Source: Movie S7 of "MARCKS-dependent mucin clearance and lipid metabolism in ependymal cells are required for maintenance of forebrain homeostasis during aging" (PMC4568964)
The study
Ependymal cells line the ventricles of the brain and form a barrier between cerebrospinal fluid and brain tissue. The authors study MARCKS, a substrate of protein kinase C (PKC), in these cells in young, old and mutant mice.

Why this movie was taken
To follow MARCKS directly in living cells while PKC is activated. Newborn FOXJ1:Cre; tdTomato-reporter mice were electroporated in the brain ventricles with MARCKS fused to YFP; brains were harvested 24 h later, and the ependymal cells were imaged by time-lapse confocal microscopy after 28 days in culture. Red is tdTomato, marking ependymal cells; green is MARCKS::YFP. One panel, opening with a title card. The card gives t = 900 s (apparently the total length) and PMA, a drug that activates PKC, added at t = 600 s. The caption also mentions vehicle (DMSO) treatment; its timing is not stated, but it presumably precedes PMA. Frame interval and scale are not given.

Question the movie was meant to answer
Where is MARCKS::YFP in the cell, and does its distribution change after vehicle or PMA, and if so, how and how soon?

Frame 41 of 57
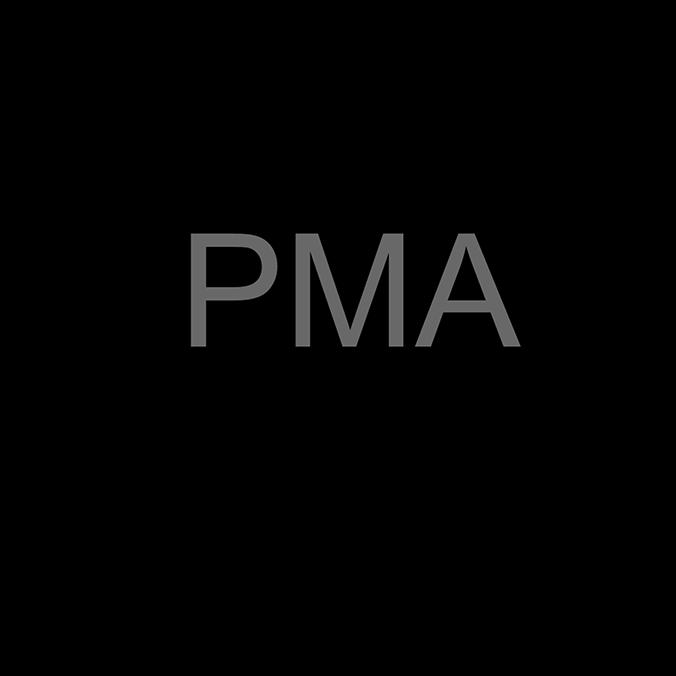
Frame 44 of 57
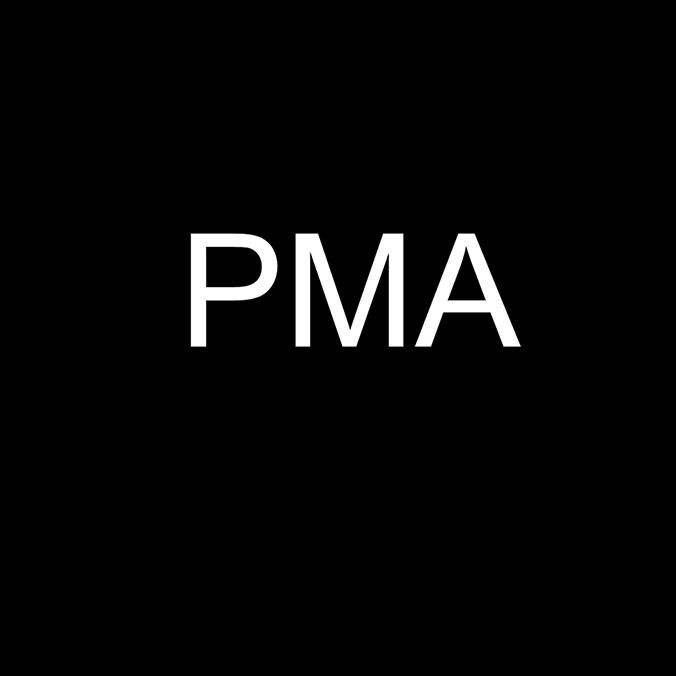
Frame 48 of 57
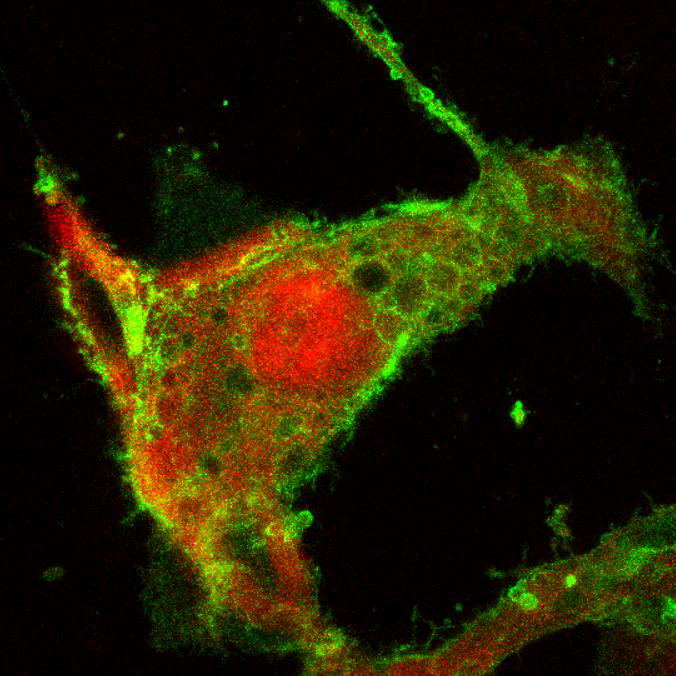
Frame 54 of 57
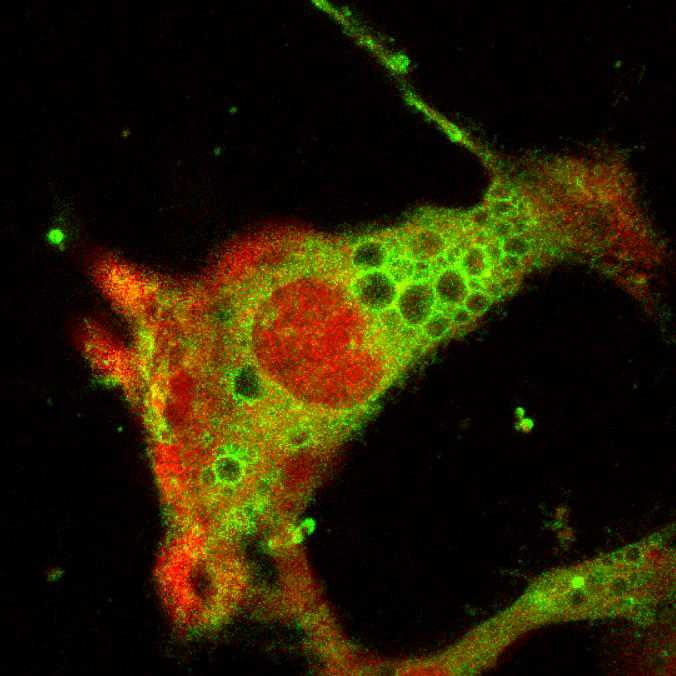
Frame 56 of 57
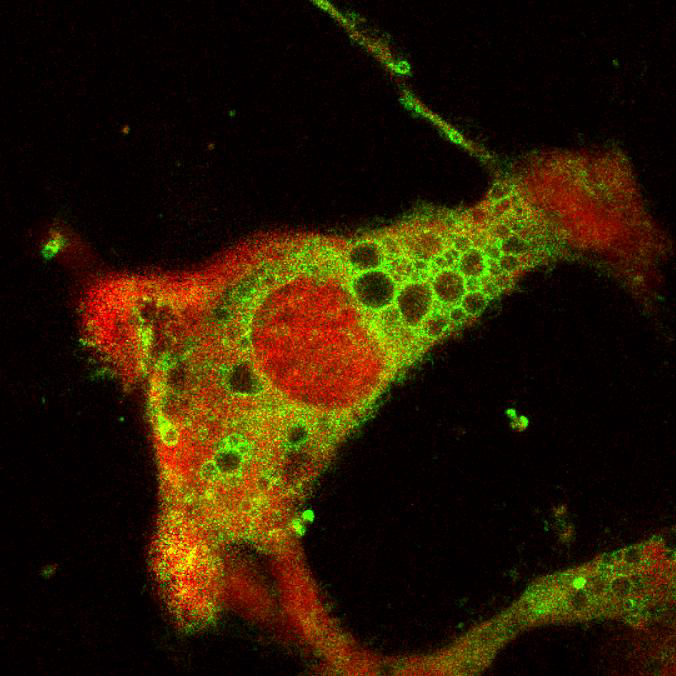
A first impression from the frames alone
Displaced MARCKS stays in a central domain and does not spread with soluble tdTomato. Seen: MARCKS fills the cytoplasm around nucleus and vacuoles, while the right end lobe stays rich in tdTomato and becomes poor in MARCKS by 54-56. That lobe carried MARCKS on its edge and surface before PMA and at 48, so it probably belongs to this cell. Inference: a freely diffusing protein should enter it as tdTomato does, so much of the displaced MARCKS may be bound to central endomembranes. In HeLa cells phorbol ester is reported to gather MARCKS near the nucleus, so a central pool has precedent, but its exclusion from a lobe is not explained by simple release into cytosol.

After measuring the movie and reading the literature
Released MARCKS misses some red-filled lobes
In one cell in one movie, tagged MARCKS released by PKC activation collects in the vacuole-rich middle while outer lobes full of soluble red protein stay poor in it, but the movie cannot show whether MARCKS is held back or the lobes lie in another plane or cell.

The deciding tests are missing. Retention needs FRAP or FLIP, a YFP-only control and a Z-stack with a membrane marker; none is in this file. What follows concerns one cell in one movie.

MARCKS lies under the plasma membrane and is released when PKC phosphorylates it, usually described as release to cytosol. The first reader saw a lobe that stays red but becomes poor in MARCKS.

That is really there. Five distinct images follow PMA. The centre brightens first, green 102 to 141, with the lobe unchanged; lobe green later falls to 37 while red rises from 77 to 108. Centre/lobe contrast in green/red spans 0.64-1.68 in 18 images before PMA and exceeds this in 3 of 5 afterwards, reaching 3.88. At equal red, the lobe has green 35 against 151 among vacuoles and 132 near the nucleus. All five outer areas boxed are green-poor relative to the centre from 52 on.

Several measurements go against a simple story. The lower-left lobe regains MARCKS, green/red 0.20 to 0.50. The right lobe does not fall steadily, and sub-boxes separate fully only in the last image. The top process, rich in vesicles, loses green from 102 to 62, so MARCKS does not simply follow vesicles. The scene also changes between 37 and 48.

Retention on internal membranes is my leading explanation, about 42%: a soluble protein should cross about 12 um within seconds (assumed diffusion), yet contrast persists. A rival is almost equal. Green falls and red rises at the same line, as at a border between cells or planes. By eye, Fig. S2C shows this cell without the left flaps and lower part that are bright in the movie, so movie and figure probably differ in plane, projection or processing. The lobe's green fringe at 48-50 supports one cell but does not settle it.

No sibling movie opened can test it: S8 and S9 lack tdTomato. Fig. S2B shows central enrichment in other cells without a volume marker; fixed HBE1 cells in Fig. S2D show wider spread.

The paper reports cytosol and vacuole membranes and its Fig. S2C crop leaves out the right lobe. The nearest paper, PMC3978357, shows p-MARCKS around perinuclear vesicles after TPA in HeLa cells. The central pool is therefore known in kind. Left as new is the contrast with a soluble marker in outer lobes, seen but unexplained.

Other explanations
1) Lobes belong to untransfected tdTomato cells, or lie off the main plane (about 40%). For: matching by eye, Fig. S2C shows the same cell at frames 48-54 without the left flaps and lower part that are bright in the movie; at 54 that lower part has red 137 against 175 in the nucleus. So figure and movie probably differ in plane, projection or processing. Red in lobe, flap and top edge looks smooth and soft; several green-poor areas have G/R near that of the nucleus, 0.20-0.25. Mosaic expression makes red-only neighbours likely. Against: the right lobe looks continuous with the main cell and carried green fringes and surface texture at 48-50, though these could overlie another cell. Deciding test, a Z-stack: not available.
2) Surface MARCKS lost from a thin lobe, with the released protein freely soluble (about 13%). For: lobe green does fall, and the lower-left lobe refills late, as slow entry would. Against: soluble MARCKS should give similar G/R; contrast is 3.88 in the right lobe at 56.
3) Display, codec, bleaching or channel depth alone (about 5%). Against: green rises in the centre while falling in the lobe, red-matched pixels still differ, and saturation is small.

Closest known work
Nearest, PMC3978357 (opened): HeLa cells, TPA 30 min; p-MARCKS gathers near the nucleus around gamma-PKC vesicles, and MARCKS-GFP cells show large MARCKS-positive vesicles. Same: phorbol ester, central vesicle-linked pool. Left as new: contrast with a soluble red protein, within minutes, in one living ependymal cell, and lobes that stay poor in MARCKS.
PMC10638260 (opened): LPS moves MARCKS to early endosomes and p-MARCKS to Golgi in macrophages; other stimulus, cell and time.
PMC6733457 (opened): MARCKS-GFP treated as moving to cytosol in INS-1 cells.
PMC4568964 (source, opened): cytosol plus vacuole membranes in this same cell.

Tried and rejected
Repeated frames: real but not the cause. Saturation: negligible. Box placement: sub-boxes separate at 56 only. Normal variation: 18 earlier images span 0.64-1.68, exceeded at 52-56. Red intensity: matched pixels still differ. My earlier reading that MARCKS follows vesicles: weakened, because the process loses green. Fine-scale red/green correlation in the lobe: 0.04 at 56 but 0.02 at frame 9, uninformative. Red texture as proof of blur or a second cell: only suggestive, the codec may smooth colour. S8/S9 as repeats: no tdTomato. The lower-right cell has no distinct lobe boxed, so it gives no second case; its G/R stays 0.91-1.19. Searches found no report of lobe exclusion, titles and abstracts only.

